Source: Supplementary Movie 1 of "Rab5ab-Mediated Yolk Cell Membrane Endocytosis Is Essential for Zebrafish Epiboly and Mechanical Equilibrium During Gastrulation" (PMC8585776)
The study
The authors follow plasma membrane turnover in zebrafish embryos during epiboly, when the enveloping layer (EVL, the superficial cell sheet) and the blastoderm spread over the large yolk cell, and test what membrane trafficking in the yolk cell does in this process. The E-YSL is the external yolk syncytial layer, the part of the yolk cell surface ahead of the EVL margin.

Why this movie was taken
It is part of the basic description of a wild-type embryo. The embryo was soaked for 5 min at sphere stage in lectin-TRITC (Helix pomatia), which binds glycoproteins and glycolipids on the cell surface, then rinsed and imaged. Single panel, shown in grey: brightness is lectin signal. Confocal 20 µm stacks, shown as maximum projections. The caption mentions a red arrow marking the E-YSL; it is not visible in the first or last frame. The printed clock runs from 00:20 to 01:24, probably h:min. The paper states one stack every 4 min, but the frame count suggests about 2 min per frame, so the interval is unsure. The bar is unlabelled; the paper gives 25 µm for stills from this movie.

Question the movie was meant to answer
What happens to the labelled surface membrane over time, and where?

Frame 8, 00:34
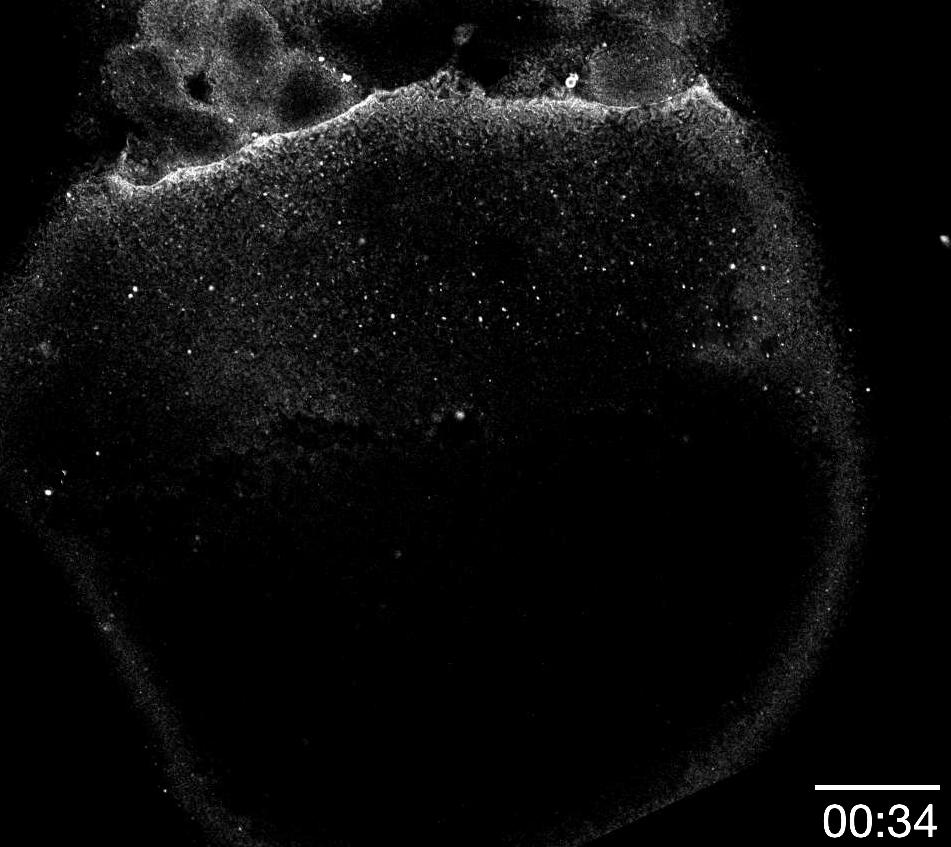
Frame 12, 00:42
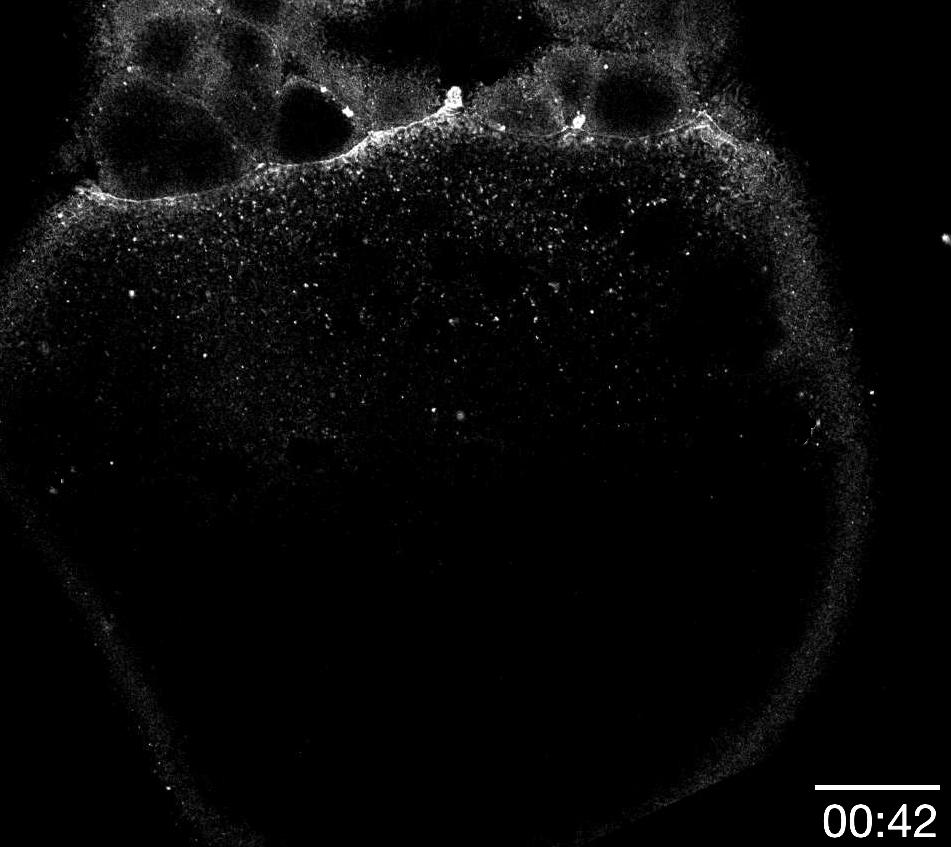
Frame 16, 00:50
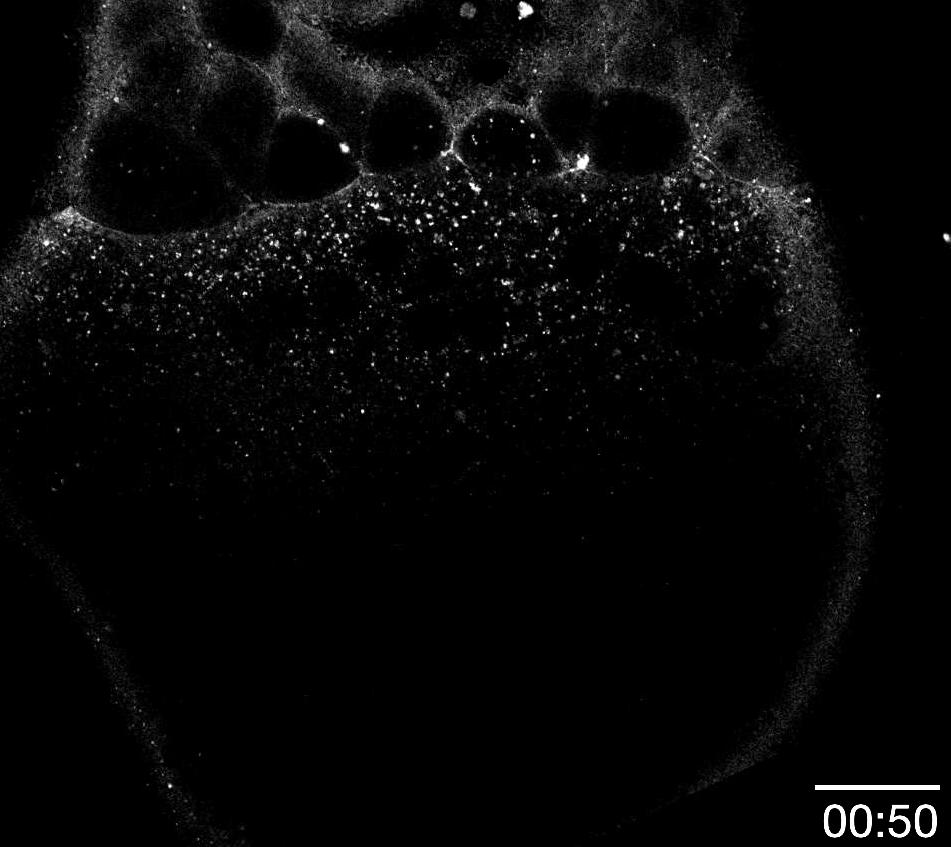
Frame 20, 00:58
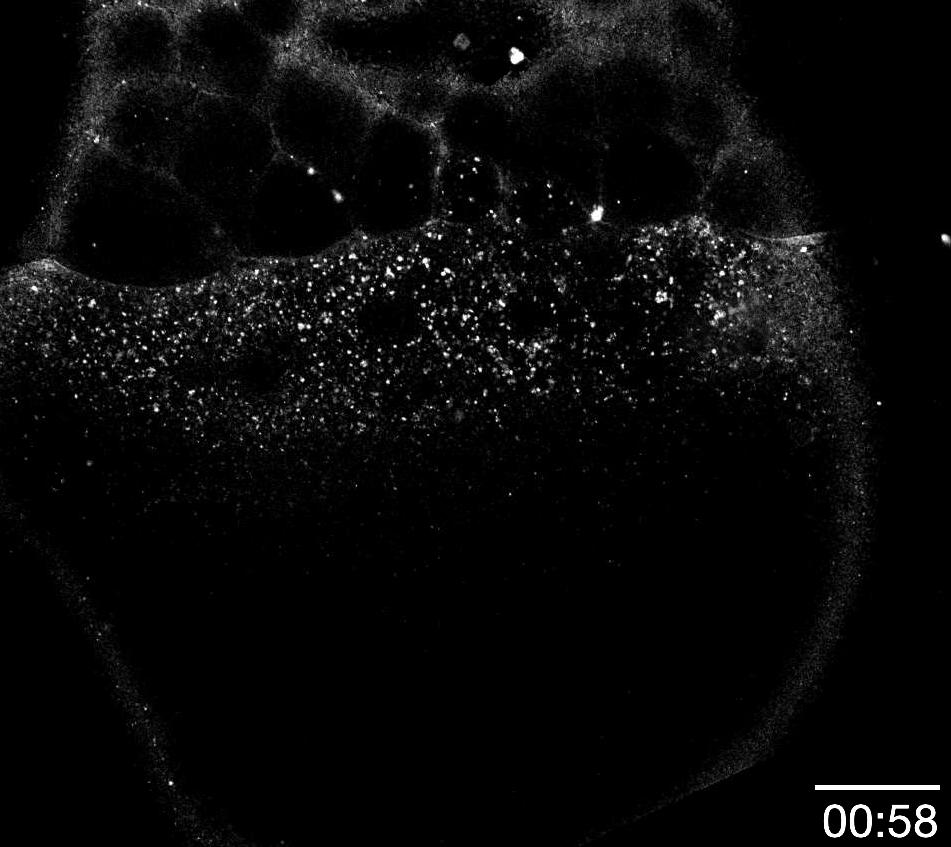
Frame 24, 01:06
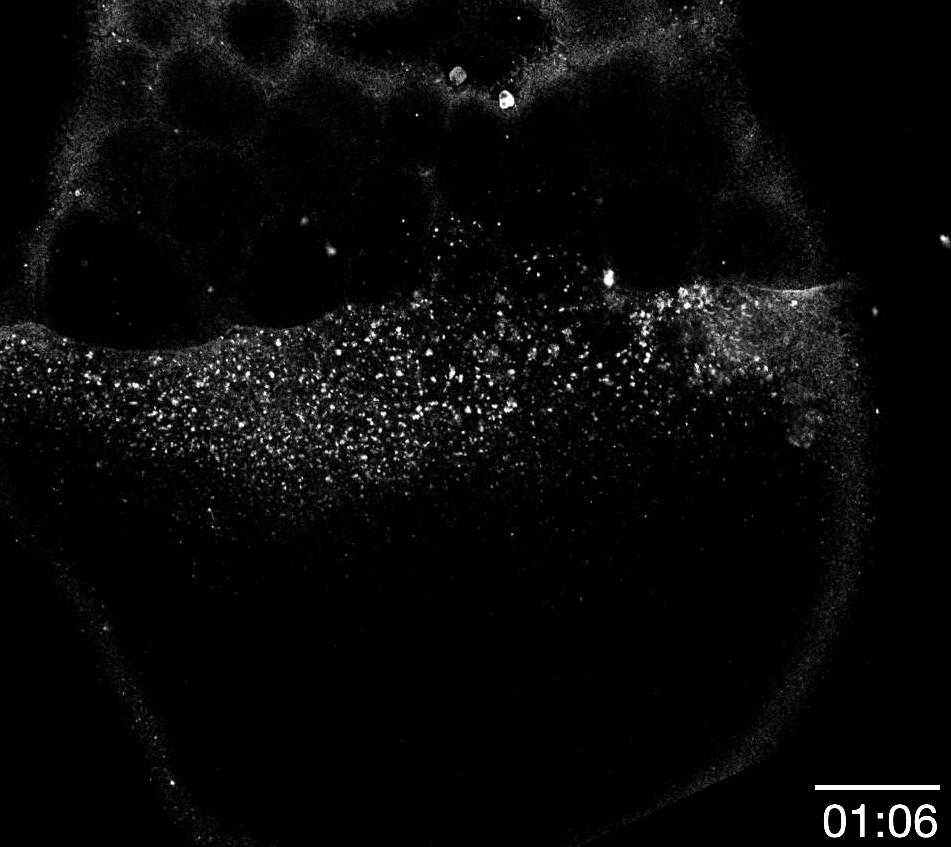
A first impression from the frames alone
Mitotic rounding of a marginal cell coincides with a burst of concentrated yolk-side membrane beneath it. Frames: as two small, sharply outlined round cells replace one marginal cell at 00:52, the tuft at its junction with the yolk becomes a grape-like cluster of lectin and the border below the pair brightens. The cluster is largely gone by 00:54 and the bright border by 00:56-00:58, when the daughters flatten. The border under the first dividing cell (00:26-00:34) also strengthened around rounding and re-spreading, but less clearly. Knowledge: mitotic cells round up and retract from their contacts. Inference: a dividing EVL cell may briefly unload the attached yolk cortex, so that its membrane buckles or blebs and then smooths or is taken up. This would make marginal mitosis a local control on yolk membrane folding, which the notes treat only as a confounder. Edge-on viewing or trapped lectin during rounding could look the same.

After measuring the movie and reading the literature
Yolk border flares beneath one dividing edge cell
Beneath one of two seemingly dividing edge cells of the spreading sheet on a single zebrafish embryo, the stained border with the yolk became about four times brighter for two frames and then faded, but whether the extra stained membrane belongs to the yolk or to the cell cannot be told.

The tests that would settle this claim cannot be run here: the movie is a projection, yolk and cell membranes carry the same label, nuclei are unmarked, and no other movie opened offers a usable division. The one internal repeat went the other way, so the flare stands at 1 of 2 divisions in one embryo.

Lectin marks the outer membranes of the yolk cell and of the sheet spreading over it. At 00:52 one edge cell is replaced by two sharply outlined spheres, still round at 00:54 and flat by 00:56. This looks like a mitosis.

The border beneath this pair does flare. Ridge brightness goes from 29 to 113 in one frame, then 86, then 31, while three neighbouring non-dividing stretches stay level at that step. The change is local, so a whole-image focus or gain step is not the cause. Below the left sphere the band is partly separate from the sphere's own rim; below the right sphere the two merge.

Several measurements weaken the link to division. The same border was about as bright at frame 12, before any rounding (74 against 65), and a non-dividing stretch rose from 35 to 58 over frames 16-20; only the abruptness stands out. In the first division the border dims as the cell pulls away and recovers as it re-spreads. The tuft was larger at frames 11-13 than at the division and only re-gathered for one frame; similar tufts persist in Video_2 between cells not seen to divide. Yolk vesicle density below the pair shows no step.

Total light over cell and border rises 27% in one frame while neighbours fall 21%, and halves within two frames. Some label is therefore turning edge-on, entering the projected slab or rising above the display floor, besides any gathering.

The best account of this single event is mechanical and geometric: rounding pulls the cell off its yolk attachment, and labelled membrane is gathered and exposed until the daughters cover it. This is inferred. The membrane could equally be the cell's own retracting edge, as cultured mitotic cells concentrate glycolipid-rich membrane there (PMC4910015), the nearest known result that I opened.

The source passages read do not mention the event, and Figures 1 and 2, which show lectin-labelled embryos, do not show it. Papers on marginal macropinocytosis and EVL cytokinesis do not join the two in the passages read. What is new is one brief flare at one cell's yolk border; mitosis as a control on yolk membrane folding is untested.

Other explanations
1. Real burst of yolk membrane folding or blebbing from unloading the cortex (first reader), about 15%. For: convoluted texture, band partly outside the left rim. Against: light not conserved, opposite order at the first division, no z data. A following burst of uptake is not supported: puncta density below the pair is 3.1-4.4 per 1000 px at frames 16-20 against 2.8-3.8 at frames 12-15, no step.
2. The dividing cell's own membrane (retraction remnants, basal skirt, bridge), about 25%. For: merges with the right daughter's rim; at frame 18 the strongest signal lies between the daughters (peak 150); cultured mitotic cells concentrate GM1 membrane at retracting edges (PMC4910015). Against: at frame 17 the band spans nearly the whole width and is partly separate from the left rim.
3. Tuft as a mitosis-induced structure, low. It predates rounding and was larger then; Video_2 has bright junction tufts lasting tens of frames under cells not seen to divide (its colour table saturates).
4. Global focus, gain or splice artefact, under 5%: neighbours level. A local depth shift remains open.
5. Lectin-rich debris or trapped free lectin: cannot be excluded, particularly for the tufts.

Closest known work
Nearest opened: PMC4910015 (passages): mitotic rounding gathers GM1-rich membrane at the retracting edge, in cultured cells and in the dividing cell itself. Left as new here: only that one marginal EVL cell shows a brief flare at its border with the yolk in an embryo.
PMC8585776 (source, opened): same movie; E-YSL folding and uptake, no link to individual divisions found.
PMC12912265 (opened, passages): E-YSL ruffling and macropinocytosis at the margin; EVL division not mentioned in the passages found.
PMC8034978 (opened, passages): EVL divisions including marginal regions, bridges torn by neighbouring stress; yolk membrane below dividing cells not described in passages read.
PMC4696517 (search abstract only): rounding epithelial cells deform or escape confinement and daughters return; no yolk.

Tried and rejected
Global gain or focus change: rejected by neighbouring stretches. Spliced or repeated frames: only the end hold. Tuft created by division: rejected, it predates it. Division-triggered increase in yolk vesicles: no step in puncta below the pair. Puncta in the daughters' footprint as a result of division: rejected as evidence, since clear puncta were already inside the cell at frames 15-16 and a cell not seen to divide in Video_2 also carries puncta. First division as a repeat: rejected, opposite order. Literature searches gave no report of the event.

